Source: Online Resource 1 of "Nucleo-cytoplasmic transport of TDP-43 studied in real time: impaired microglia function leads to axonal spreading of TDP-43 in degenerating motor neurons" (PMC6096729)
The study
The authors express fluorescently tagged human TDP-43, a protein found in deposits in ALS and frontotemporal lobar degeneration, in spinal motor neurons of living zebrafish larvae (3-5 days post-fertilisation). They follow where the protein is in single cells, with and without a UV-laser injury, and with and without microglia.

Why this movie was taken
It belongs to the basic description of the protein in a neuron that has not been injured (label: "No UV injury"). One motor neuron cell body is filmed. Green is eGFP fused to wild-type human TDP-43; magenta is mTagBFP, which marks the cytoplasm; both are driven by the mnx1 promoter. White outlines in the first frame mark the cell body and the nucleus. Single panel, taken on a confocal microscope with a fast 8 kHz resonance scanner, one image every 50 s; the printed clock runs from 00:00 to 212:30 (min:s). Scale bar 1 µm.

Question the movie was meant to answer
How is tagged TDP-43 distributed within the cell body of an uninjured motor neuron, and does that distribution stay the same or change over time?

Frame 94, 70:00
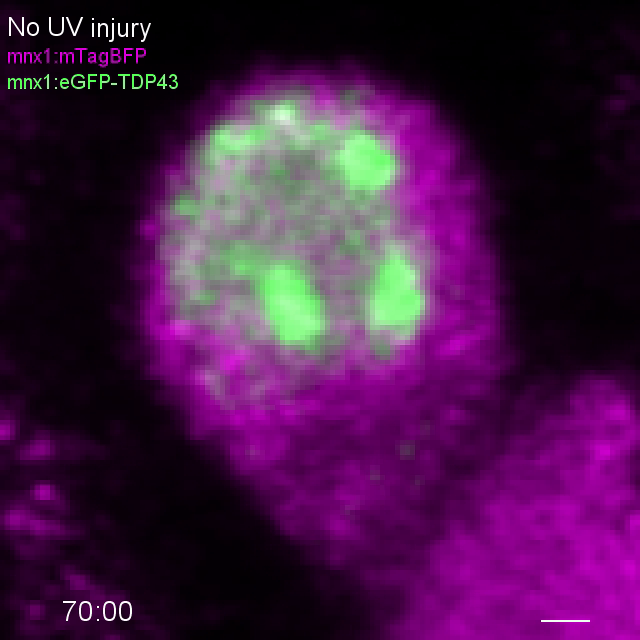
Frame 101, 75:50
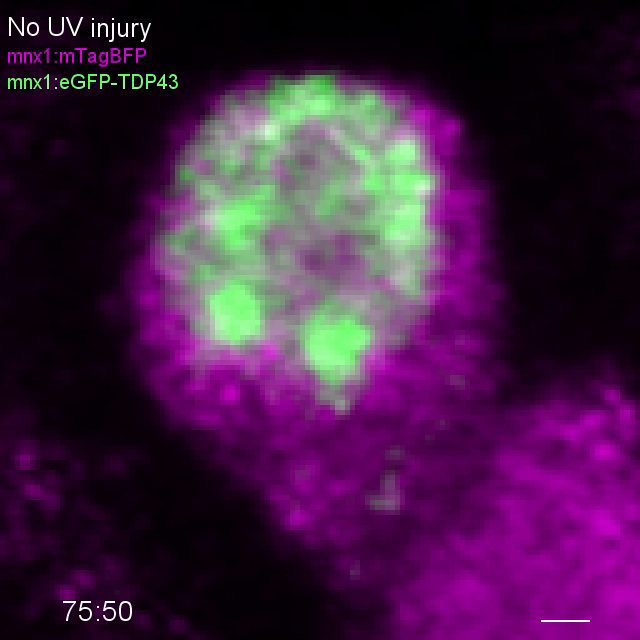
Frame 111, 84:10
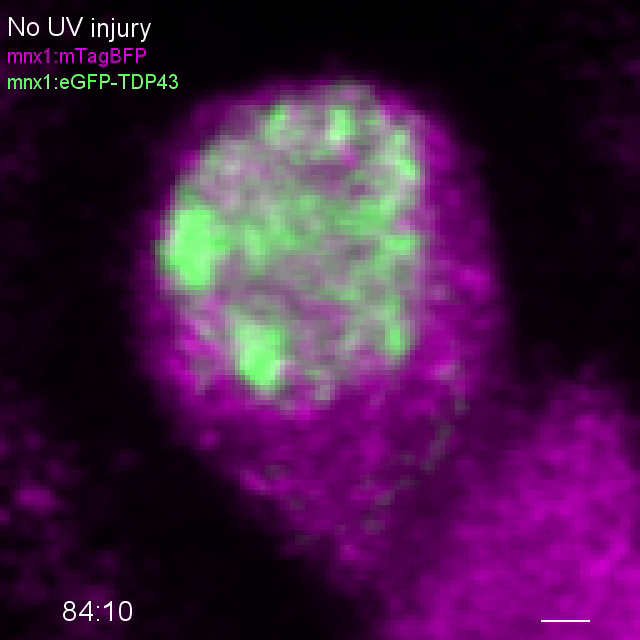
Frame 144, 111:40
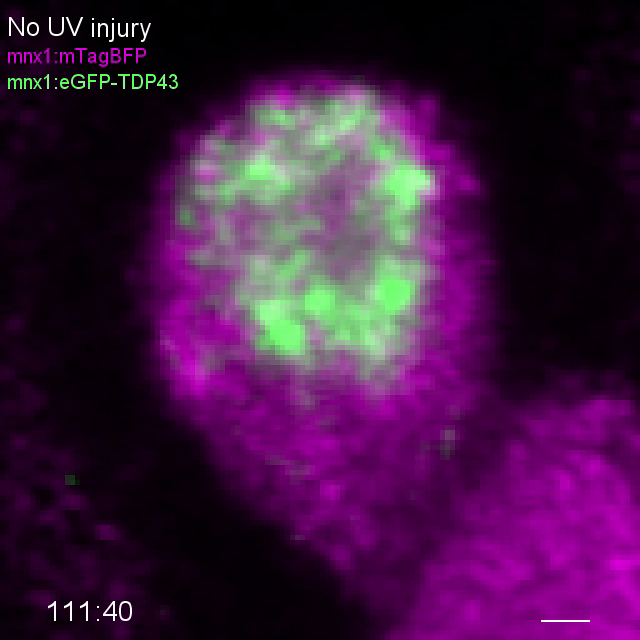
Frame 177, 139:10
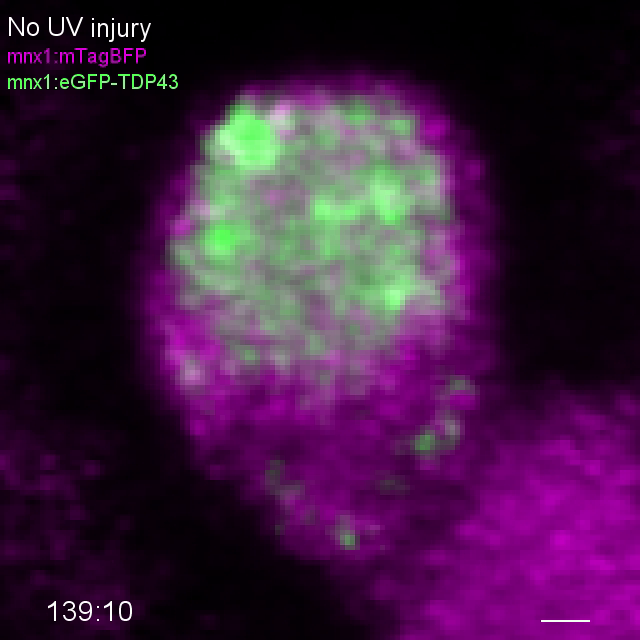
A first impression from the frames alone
EGFP-TDP-43 puncta slowly build up along a fixed line at the cell margin in an uninjured neuron. Seen: puncta are sparse and scattered early. They recur as a curved row beside the neighbour at 80:00-84:10, as a beaded string at 139:10 and 149:10, and as persistent clusters at the shoulder and taper tip from 168:20 to 212:30. The middle of the taper stays dim, and the mTagBFP-positive neighbour shows no eGFP. The puncta hold their place in the cell while the nucleus turns, so they are not coupled to nuclear motion. Known: TDP-43 shuttles and can enter cytoplasmic RNA granules. Lysosomes can accumulate autofluorescence or undegraded eGFP. Inference: candidates are TDP-43 or degraded eGFP collecting on marginal organelles, granules on a cortical track, or material in a thin process of another cell (glia or microglia) squeezed between the two neurons. Light stress from three and a half hours of imaging could drive it. This bears on the question directly, because the cytoplasmic pool of an uninjured cell is not fully static.

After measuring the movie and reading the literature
Faint cytoplasmic TDP-43 patches grow in unlasered neuron
In the one neuron filmed without laser injury (1 of 1), weak green TDP-43 signal outside the nucleus grew about tenfold on the display over 3.5 hours in a V-shaped zone of the cell's taper, but mostly in two steps that coincide with the cell shifting in the image, so a true build-up is possible but not proven.

One neuron, one plane, no z-stack: the test that would separate a true build-up from a changed optical section cannot be run. The movie shows a motor neuron without UV injury. TDP-43 is overwhelmingly nuclear; the claim concerns weak green signal in the tapering cytoplasm.

The increase is in the pixels. Displayed taper green rises about tenfold while the BFP-positive neighbour and background stay flat. The nucleus dims, so a brighter display is not the cause. Re-segmenting the moving cell in each time bin keeps the rise, 1.5 to 12.9, with cytoplasmic BFP falling slightly.

The description needs changing. Consecutive frames redraw the beads and their residual pattern correlation is low after one frame. Deconvolution and a hard black level would make dim signal look beaded (Methods; inference). What persists is a territory: right shoulder, taper tip and, later, left side, around a dark centre. Its peak lies about 1 um inside the valley separating the two neurons, where green is zero. That disfavours a glial process in the gap and a line on the membrane.

The time course is the weak point. Green is near zero until about frame 94, steps to 3 after the cell drops by almost 1 um, reaches about 7 by frame 200, steps to about 15 by frame 228 while the cell shifts and its taper section enlarges, then stops rising. Frames 101-150 are flat, cell-frame bins over 101-190 are not monotonic, and late taper green fluctuates together with nuclear green (0.49), as focus changes would give and export would not. For a true part: the climb over 101-200 (rho 0.54) with little movement, and a far greater rise at margin and tip than in the centre.

No other movie follows an uninjured neuron. One of four close-ups has peripheral cytoplasmic granules before UV (MOESM7), and MOESM6 shows a marginal strand with a dark centre after UV.

The paper reports a 22% non-nuclear pool, calls it relatively diffuse, mentions occasional cytoplasmic aggregates and shows pre-UV puncta in Fig. 6aii, but uses this movie only for nuclear granula. The nearest external work found that prolonged blue light alone did not move EGFP-TDP-43 into the cytoplasm (PMC7035286), weakening the light-stress reading.

Conclusion: real signal within the cell outline; slow build-up unproven; granules-on-a-track unsupported; cause untested. A raw z-stack time-lapse with an eGFP-only sibling would decide.

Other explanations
1. Section change alone (static pool moving into focus), about 0.45. For: timing of both steps, shrinking section, receding neighbour, positive correlation with nuclear green. Against: rise over 101-200; no detrended correlation with cell area (0.04) or neighbour edge (0.10).
2. Display or gain drift, <0.05: neighbour and background flat, nucleus falling. The black level amplifies the rise.
3. BFP bleed-through or conversion, about 0.05: the BFP-bright neighbour never turns green. One other cell in MOESM3 gained green (0.1 to 11.5); late expression or a signal change there cannot be separated.
4. Glial or microglial process between the neurons, about 0.05: green is about 0 at the valley. A process above or below is not excluded; no marker.
5. Lysosomal autofluorescence or eGFP remnants, about 0.15: restricted territory fits; untested, no marker.
6. Granules on a cortical track, about 0.1: beads do not persist, though fast granules could look the same at 50 s.
7. Early degeneration or light stress, about 0.1: MOESM6 shows a similar strand and dark centre after UV. Against: no blebbing or nuclear collapse; nuclear green loss (about 14%) is close to BFP loss from its peak (about 13%), so bleaching suffices. The cell's section does shrink, which focus can also explain.

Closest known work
PMC6096729 (opened, source): same construct; ~20% cytoplasmic pool, occasional aggregates, nucleus-to-cytoplasm redistribution after UV; no slow rise without injury.
PMC7035286 (opened by passages; nearest external): zebrafish spinal motor neurons; opTDP-43 spreads into the cytoplasm after about 90 min of blue light, without foci up to 4.5 h. Prolonged blue light alone gave neither mislocalisation nor foci of EGFP-TDP-43z. Same cell type and timescale; differs in light-responsive tag, zebrafish TDP-43 and LED field. It counts against a simple light effect here. Left as new: at most an unconfirmed, uneven rise of human eGFP-TDP-43 in part of the taper of one cell.
PMC9133736 (opened by passages): stationary, oscillatory and motile GFP-TDP-43 granules in cultured cortical axons; not somatic build-up.
PMC9485239 (abstract only): stress lowers TDP-43 mobility; not in vivo over hours.

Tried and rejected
Gain drift or bleed-through: rejected by flat neighbour and background. Long-lived individual puncta: not supported by lag correlation and consecutive frames. Location in the gap between cells: rejected by perpendicular profiles. In-plane motion of a fixed ROI as sole cause: the rise survives re-segmentation. Green-poor centre as a BFP void: not supported as a general match; green-BFP correlation in the taper only 0.52, then 0.28. Focus drift: not rejected, and favoured by several measurements.

